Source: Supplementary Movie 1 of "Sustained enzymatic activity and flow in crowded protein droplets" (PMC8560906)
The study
The authors build a cell-free, cytoplasm-like system. Bovine serum albumin (BSA), crowded by polyethylene glycol (PEG, 4 kDa), separates into dense, viscous protein droplets in a PEG-rich continuous phase. Enzymes are concentrated in the droplets, and small substrates and products can pass in and out. No living cells are filmed.

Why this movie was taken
To look at the interior of droplets while the enzyme works. The droplets contain 1.0 µM jack bean urease, with 100 mM urea present; urease converts urea to carbon dioxide and ammonia, a base. White spots are fluorescent tracer nanoparticles (given as 200 nm radius; the methods list 0.2 and 1 µm diameter beads). The droplet material and the surrounding phase are not labelled and look black. Single panel: a group of neighbouring droplets, one cut off by the bottom edge. 301 frames; the printed clock runs 00:00 to 10:00, most likely min:s, so about 2 s per frame. Scale bar 20 µm.

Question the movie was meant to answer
How, if at all, do the tracers move inside urease-loaded droplets supplied with urea, and does any movement relate to the position of neighbouring droplets?

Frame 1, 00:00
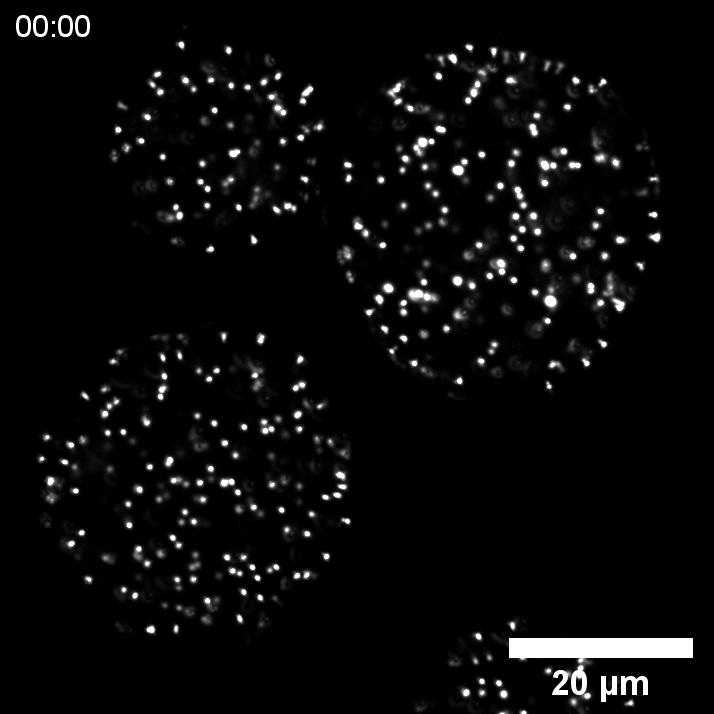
These droplets are membrane-free, cytoplasm-like compartments: PEG crowds the albumin into dense, viscous protein drops, and urease is concentrated inside them with it. Urea enters from the PEG-rich phase, urease splits it into ammonia and carbon dioxide, and these products leave. Because ammonia is a base, working droplets should raise the pH inside and around themselves. Neighbours share the surrounding fluid, so product probably builds up in the gaps between them and makes each droplet's surroundings lopsided. That could unbalance surface tension or other interfacial stresses and drive flow, and the tracers are there to reveal it. Passive beads in so viscous a material should otherwise only jiggle slowly.

At the start, the protein phase holds nearly all the beads: they fill three roughly round, separate droplets, about 24, 34 and 37 µm across in this plane, plus part of a fourth, while the continuous phase is almost empty. The two upper droplets lie only a micrometre or two apart, and the lower one is several micrometres from both. Beads are scattered through each interior and along its edge, with a few clusters but no obvious accumulation facing a neighbour. Urea is already present, so catalysis is probably under way, but one frame cannot show whether the interior is flowing.

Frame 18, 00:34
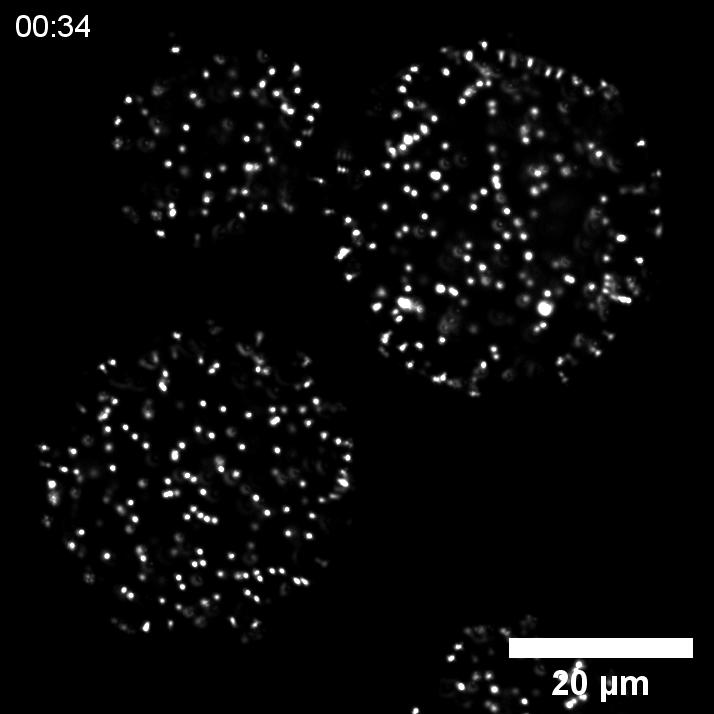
The droplets are circulating internally, each with a current oriented by its neighbours. In the large upper droplet, core beads stream together toward the side where both neighbours lie, up to about 2.6 µm in 34 s (roughly 0.06 µm/s), while those on the far side barely move. Beads along both its top and bottom edges slide the opposite way at about 0.04 µm/s. The small droplet's interior moves toward the other two at about 0.05 µm/s, the lower droplet's more slowly toward the large one at about 0.03 µm/s, and the cut-off droplet's creeps toward the lower one. Because beads move together, in different directions in different droplets while the outlines hold, Brownian jiggling, stage drift or whole-droplet motion cannot explain this.

The pattern fits a Marangoni flow: ammonia probably accumulates between neighbours and lowers interfacial tension there, so the surface is pulled toward the far side while the core returns toward the neighbour. In other work, ammonia lowers the tension of such albumin droplets, and enzyme-free ones flow internally toward an ammonia source (PMC11082165). Here neither pH nor tension is measured, and without a urea-free control the link to catalysis remains an inference.

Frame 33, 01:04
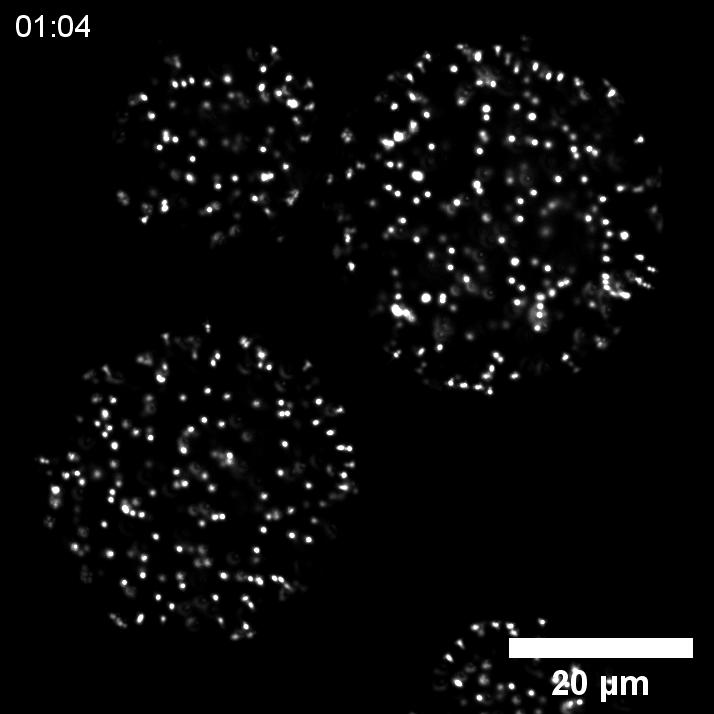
The droplets keep the same neighbour-oriented currents running, so something is driving them continuously. In a fluid this viscous, flow should stop almost at once without forcing, and ammonia would diffuse across these gaps within about a second. A lasting gradient would therefore need ongoing production, probably by urease.

Core beads in the large droplet advance another 2 µm or so in 30 s (about 0.065 µm/s). Near the front the stream fans out, upper beads bending toward the small droplet and lower ones toward the lower droplet. That is how a single stream spreads before an interface, so the fan does not by itself show separate responses to two neighbours. The far side remains almost still.

The return path is clearer in the small droplet: its core moves toward the other two at a similar speed, while beads along its lower edge slide backward by 2 µm or more. The lower droplet's core moves more slowly (0.035 µm/s), with its side edges slipping away from the large droplet. This opposed rim and core motion supports surface-driven circulation, though it does not show that pH sets the tension.

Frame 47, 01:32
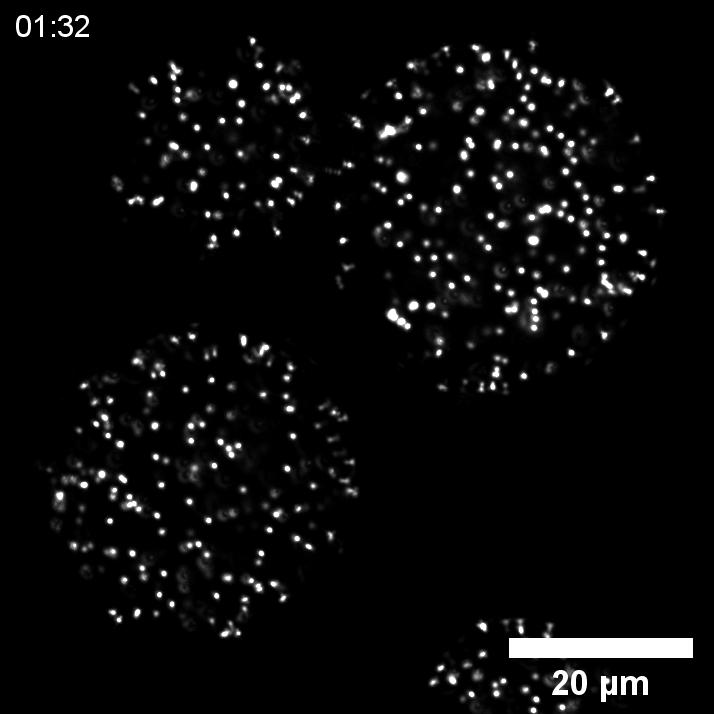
The large droplet's current now shows where it turns: interior fluid flows toward its neighbours, slows near the interface and is carried away along it. A bright mid-droplet bead advances about 1.6 µm in 28 s (roughly 0.06 µm/s), but beads just inside the face toward the small droplet gain only about 0.6 µm, as expected where a stream meets an interface. A rim bead just above that face slides about 1.6 µm up and away from the neighbour, and bottom-rim beads slip the other way round. The surface therefore divides between the two neighbours, which strengthens the case for a surface-driven flow.

The small droplet's core still moves toward the other two as its lower rim slips backward. The lower droplet's core drifts toward the large one at about 0.04 µm/s, somewhat faster than in the first half minute. The cut-off droplet's interior keeps shifting toward the lower droplet, its nearest visible neighbour, so it probably senses the group too. The large droplet's speed holds and the lower one's is rising, so the drive, probably ongoing ammonia production, shows no decline.

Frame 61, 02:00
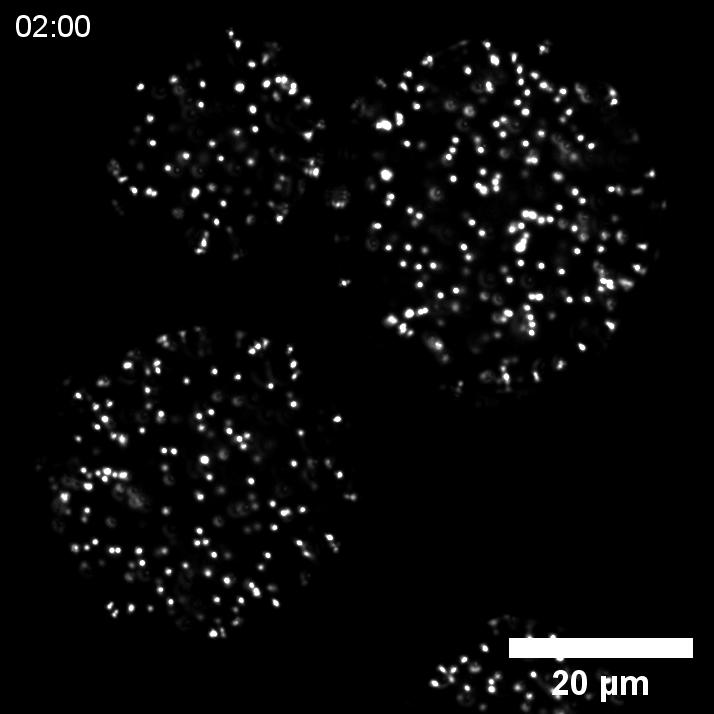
The large droplet's circulation keeps return paths on both flanks. Core fluid still streams toward its neighbours at about 0.06 µm/s, and a row of three beads lower down heads obliquely toward the lower droplet, about 1.8 µm in 28 s. Beads along the bottom edge slide 1 to 1.5 µm the other way, toward the droplet's far side, mirroring the slip along the top. Nearest the small droplet, beads blur or vanish with little sideways shift, so surface fluid there probably spreads out of the focal plane too, as expected for a three-dimensional toroidal loop.

The small droplet also returns fluid on both sides: beads on its upper and left rims slip backward by about 2 µm as its core advances. The lower droplet's core moves obliquely toward the large one by about 1.2 µm (0.045 µm/s), faster than at the start, and its rim slip has strengthened too. Core and rim speeding up together suggests a real gain in drive, probably from a product gradient that is still building around it. This symmetry of core and rims supports an interfacial drive.

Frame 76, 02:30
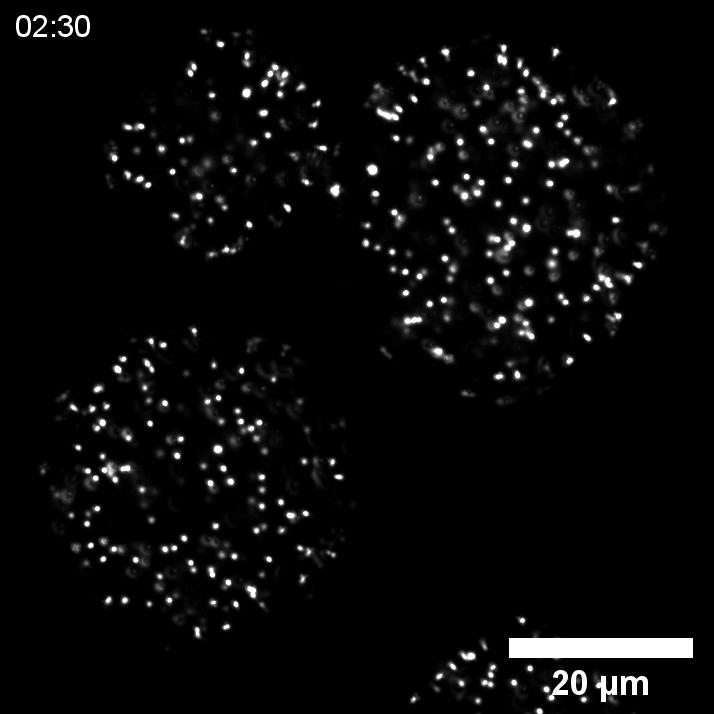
All four droplets are still circulating, and the cut-off one shows both limbs of its loop. A bead on its upper edge slides about 1.7 µm away from the side facing the lower droplet, while its interior creeps toward that neighbour at about 0.03 µm/s; beads on its facing flank shift by well under 1 µm, as expected near a turning point. The idea that it also senses its neighbours is therefore stronger.

Flow also crosses the focal plane. In the large droplet, a bright mid-droplet clump advances roughly 2 µm, blurring and loosening. A blurred cluster at its face toward the small droplet sharpens with little sideways shift, while beads on the lower droplet's upper face fade. Blurring in some places and sharpening in others argues against focus drift alone and fits fluid turning out of plane near the faces.

In-plane cores still travel 1 to 2 µm in 30 s, with the large droplet's far side nearly still. The lower droplet, slowest at the start, now reaches nearly 0.05 µm/s. Urease therefore probably still maintains the product gradient, though pH and tension remain unmeasured.

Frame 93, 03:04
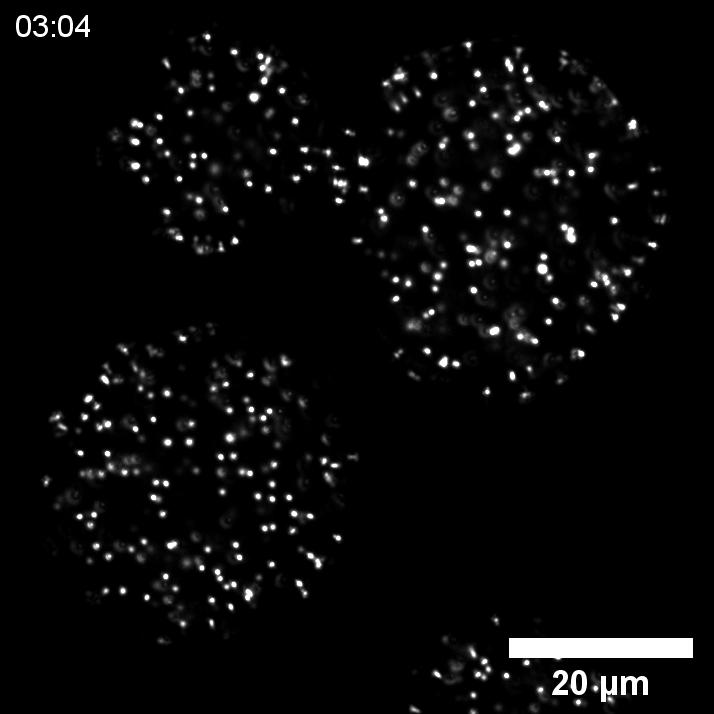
Fluid is surfacing where the large droplet faces the small one. The clump that had just sharpened there is joined by other beads, so the formerly dark gap seems to fill, with only a micrometre or two between the nearest beads of each side. They lie within the large droplet's earlier outline or along the small one's rim, and neither outline advances, so the beads are probably rising into focus while the gap itself holds. A bright bead inside the large droplet's face creeps about 1.3 µm toward the small droplet and upward, and a lower one advances roughly 1 µm. With the protein phase unlabelled, a fluid bridge cannot be confirmed, and neither droplet has rounded toward a merged shape.

The circulation is at its strongest so far in the large droplet: core beads travel about 2.6 µm in 34 s (0.07 to 0.08 µm/s). The small and lower droplets' cores advance about 2 µm while their rims slip backward. Urease therefore probably still sustains the drive. In other work such active droplets pull together and coalesce when free, but keep only the internal flow when pinned to the surface (PMC11082165); the still outlines here suggest pinning.

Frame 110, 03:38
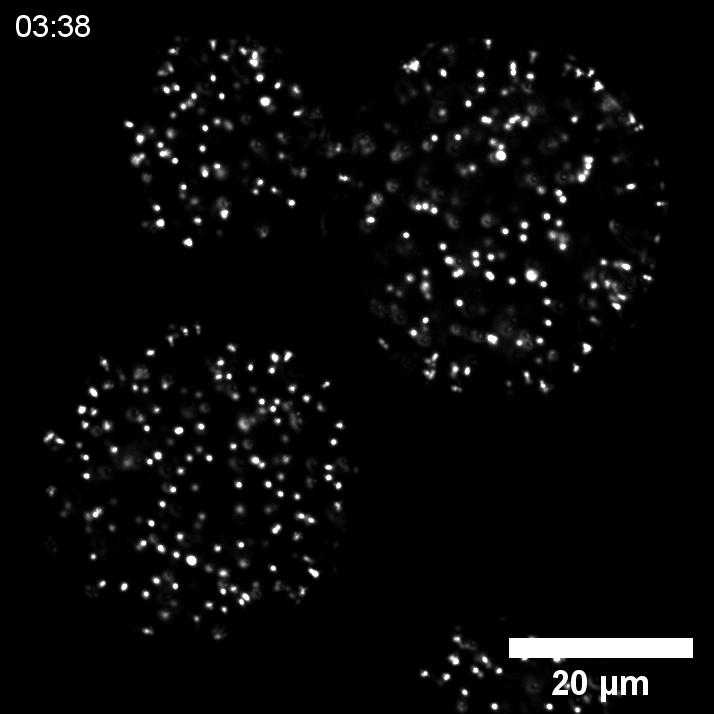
The droplets are still circulating toward their neighbours, and the upper pair shows no sign of merging. The beads at their facing surfaces have mostly blurred, and the brightest on the large droplet's face shifts about 2 µm sideways along that face as it fades. Two beads at the notch between the droplets begin to slide up along the large droplet's own surface. Fluid there is therefore turning along the interface and out of the focal plane. No bead visibly crosses from one droplet to the other, though contact cannot be excluded.

Core and surface still move in opposite directions. In the large droplet, core beads advance 1.4 to 2.5 µm toward its neighbours (0.04 to 0.07 µm/s), while beads along the top and bottom edges slip 1.4 to 2 µm away. The lower droplet's core moves about 2 µm obliquely toward the large droplet (0.05 µm/s) as its left rim slides backward, nearly twice its initial pace. Proximity without coalescence leaves the flow pattern intact, as expected if urease's products still bias the interfaces, a cause this movie cannot test.

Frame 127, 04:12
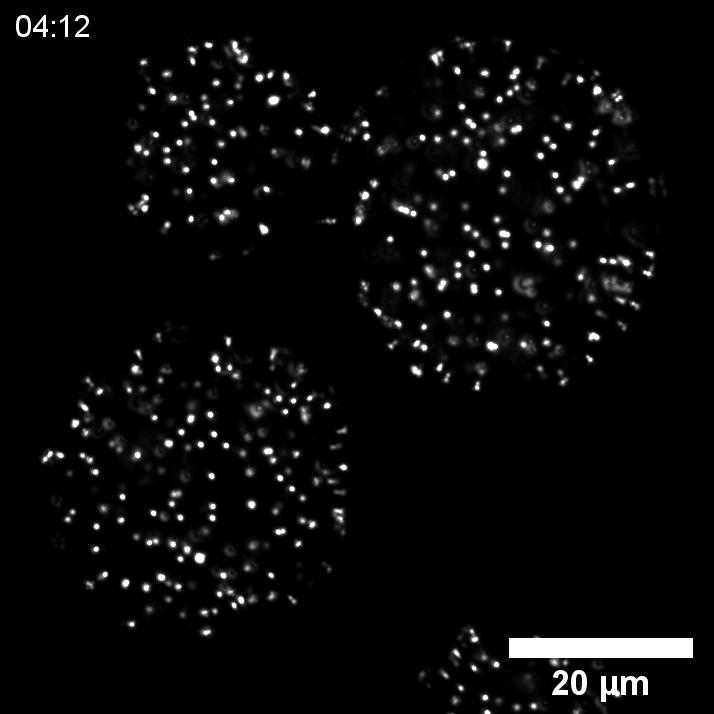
The large droplet's core current still spreads toward its two neighbours, and the flow is smooth enough that beads travel in formation. Its brightest upper bead moves about 2.2 µm toward the small droplet in 34 s (0.065 µm/s). A row of three closely spaced beads advances similarly, stays together and tilts only slightly, as expected for slow, viscous shear. Lower beads head obliquely toward the lower droplet by nearly 2 µm, and more beads sharpen along the face turned that way, while a bright mid-droplet bead defocuses. Top-rim beads slip back 2 to 3 µm.

At the face toward the small droplet, beads come into focus again, but none crosses and the outlines stay separate, so fusion remains unsupported. The lower droplet's core rises obliquely by 1.5 to 2 µm as its left rim slides down.

After four minutes the large droplet has not slowed and the lower one runs at about 0.05 µm/s, up from 0.03 at the start; only the small one may have eased slightly. Urease is probably still well supplied: 100 mM urea is several times the 23 mM Michaelis constant reported for this system (PMC11082165), so some urea could be used up with little loss of rate.

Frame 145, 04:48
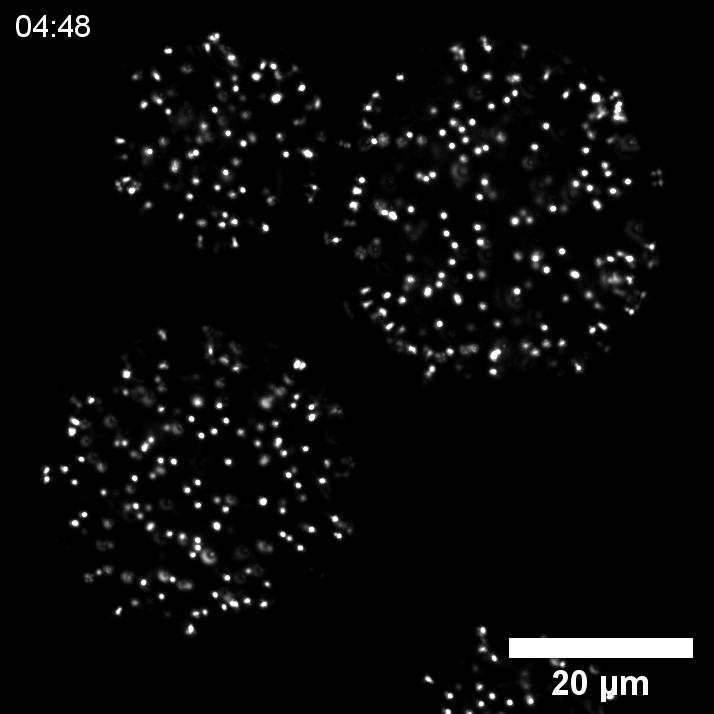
The lower droplet now shows the rear end of its circulation, where surface fluid converges and feeds back into the core. Core beads move obliquely toward the large droplet by about 2 µm in 36 s (0.05 to 0.06 µm/s). Left-rim beads slide down by about 1.3 µm and bottom-rim beads run leftward by nearly 2 µm, both heading for the pole opposite the large droplet, where beads barely shift. The axis points at the large droplet, not at the slightly nearer small one. A larger enzyme load could explain that, but equal pulls would give nearly the same axis, because the cut-off droplet on the other side offsets the small one.

The large droplet's core keeps streaming at about 0.06 µm/s while its brightest bead blurs out of plane. Its neighbour-facing beads advance roughly 1 µm. Beads disappear from the outermost part of its lower margin, so the lit edge there draws in by about 1.4 µm, but its other edges hold. The droplet is therefore not shifting, and rim beads have more likely been carried along the surface or out of focus. Beads between the upper pair have thinned out again, and nothing suggests fusion.

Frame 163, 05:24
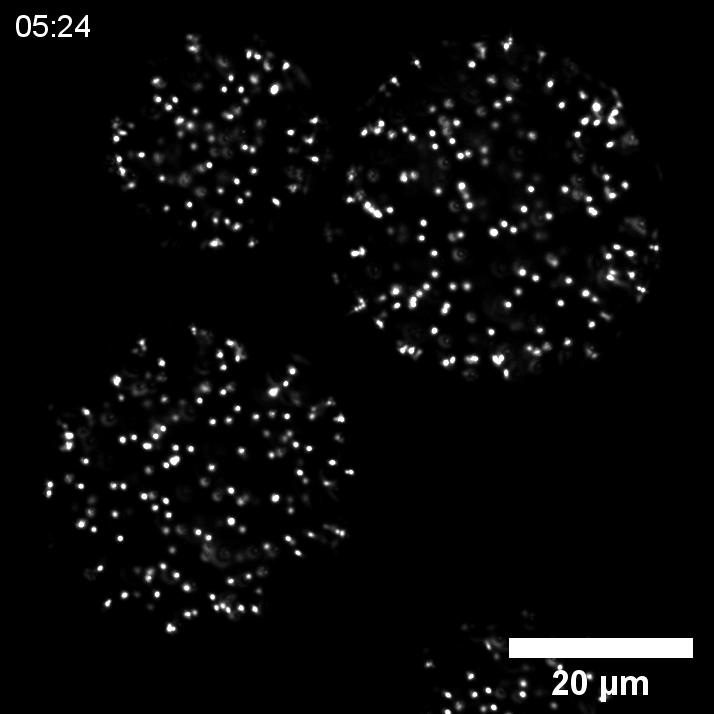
The large droplet's core current slows down as it nears its neighbours, as expected when viscous, incompressible fluid meets an interface and must turn along it. Over 36 s, a mid-droplet trio travels about 2.5 µm (0.07 µm/s) and a chain nearer the front about 2 µm, angled toward the lower droplet. A row close to the face gains about 1.7 µm, while a bead at the face shifts only about 0.5 µm as it sharpens into focus.

The other loops persist. The lower droplet's core advances 1.5 to 2 µm as its left and bottom rims slip 1.5 to 2 µm rearward. The small droplet's lower rim also slips back by about 2 µm, but its core has eased to about 0.04 µm/s, from more than 0.06 around two minutes. Its rim keeps most of its pace, so part of that loss may come from the imaged section moving off the droplet's midplane. No bead visibly crosses the upper gap.

Urease's products probably still bias the interfaces, though not all in one direction: in other work ammonia lowers the tension of these droplets while bicarbonate raises it (PMC11082165). Bead motion cannot separate them.

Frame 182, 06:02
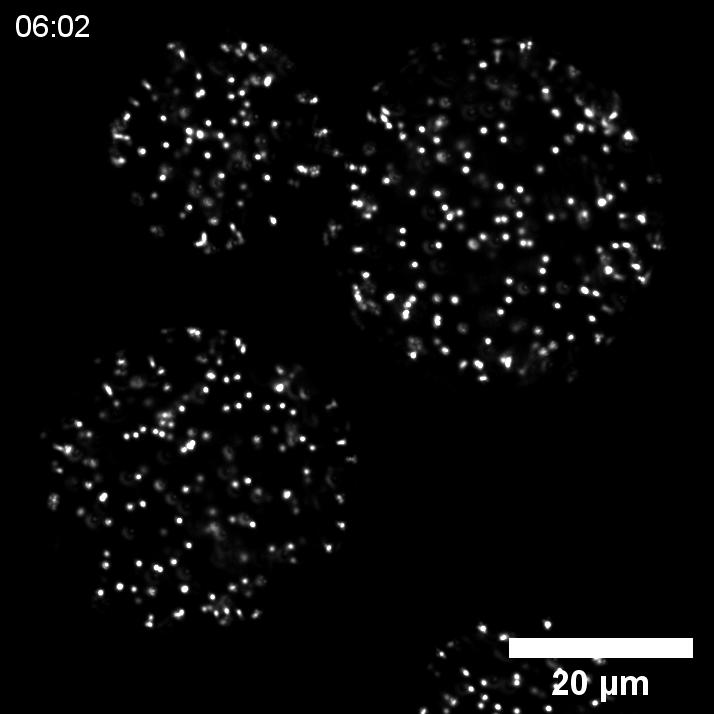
The cut-off droplet is now turning core flow into surface flow near the face it presents to the group. Beads there sharpen into focus, and two on its upper edge then slide about 2 and nearly 3 µm rightward, away from the side facing the lower droplet, while beads on that side barely move. Its surface therefore diverges from a pole turned toward its nearest visible neighbour.

The lower droplet brakes its core flow like the large one: mid-core beads advance about 2.2 µm toward the large droplet in 38 s (0.06 µm/s), but a bright bead near the front gains only about 0.8 µm. Its left rim slips rearward by up to about 2 µm, and its right rim by less.

The large droplet still streams at 0.06 to 0.07 µm/s. Its mid-droplet trio now stretches apart as the leading bead blurs, so fluid there is deforming and leaving the plane. Beads reappear near the upper gap, but none visibly crosses.

After six minutes the large and lower droplets hold their speed, which suggests urease still has ample urea, although that supply is not measured. The small droplet's core stays slower, near 0.04 µm/s.

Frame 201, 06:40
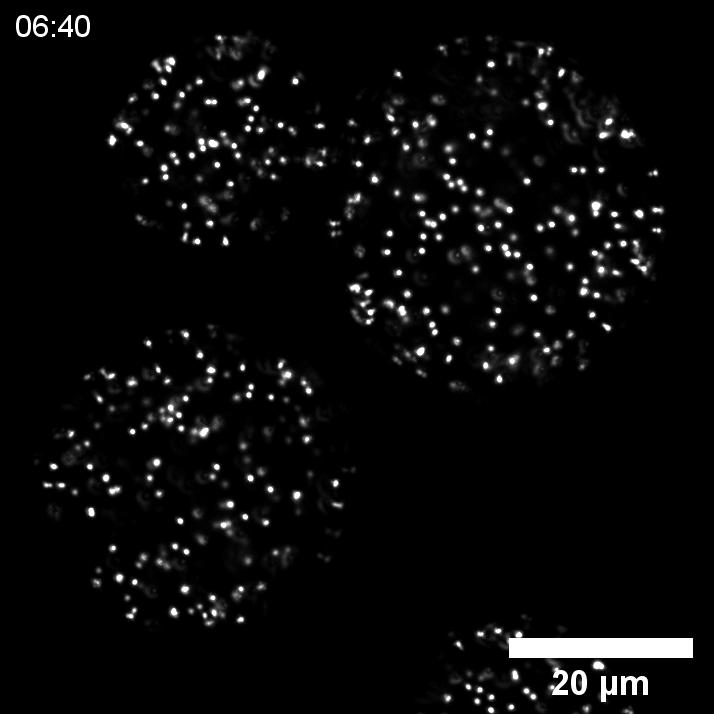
The large droplet now reveals the rear turn of its loop, where surface fluid leaves the rim and sinks back toward the core. Beads still slip about 2 µm rearward along its top edge and about 1.7 µm along its bottom edge, while two just inside the upper rear flank descend steadily by 1.2 to 1.6 µm in 38 s. Rim beads nearby barely move, and the two rim streams meet there, on the side opposite the lower droplet, as expected at a second stagnation point. New beads sharpen late in the interval as another defocuses, so the return is probably three-dimensional.

This inward supply feeds the forward stream, which advances about 1.8 to 2.3 µm (0.05 to 0.06 µm/s) and slows toward the upper flank, where shear against the returning rim is expected. The smaller and lower droplets' cores still advance about 1.5 to 2 µm toward their neighbours, and no bead visibly crosses the upper gap. Urease probably still sustains the interfacial gradient: the large and lower droplets have lost little speed, although the small droplet's core runs at about two-thirds of its early pace.

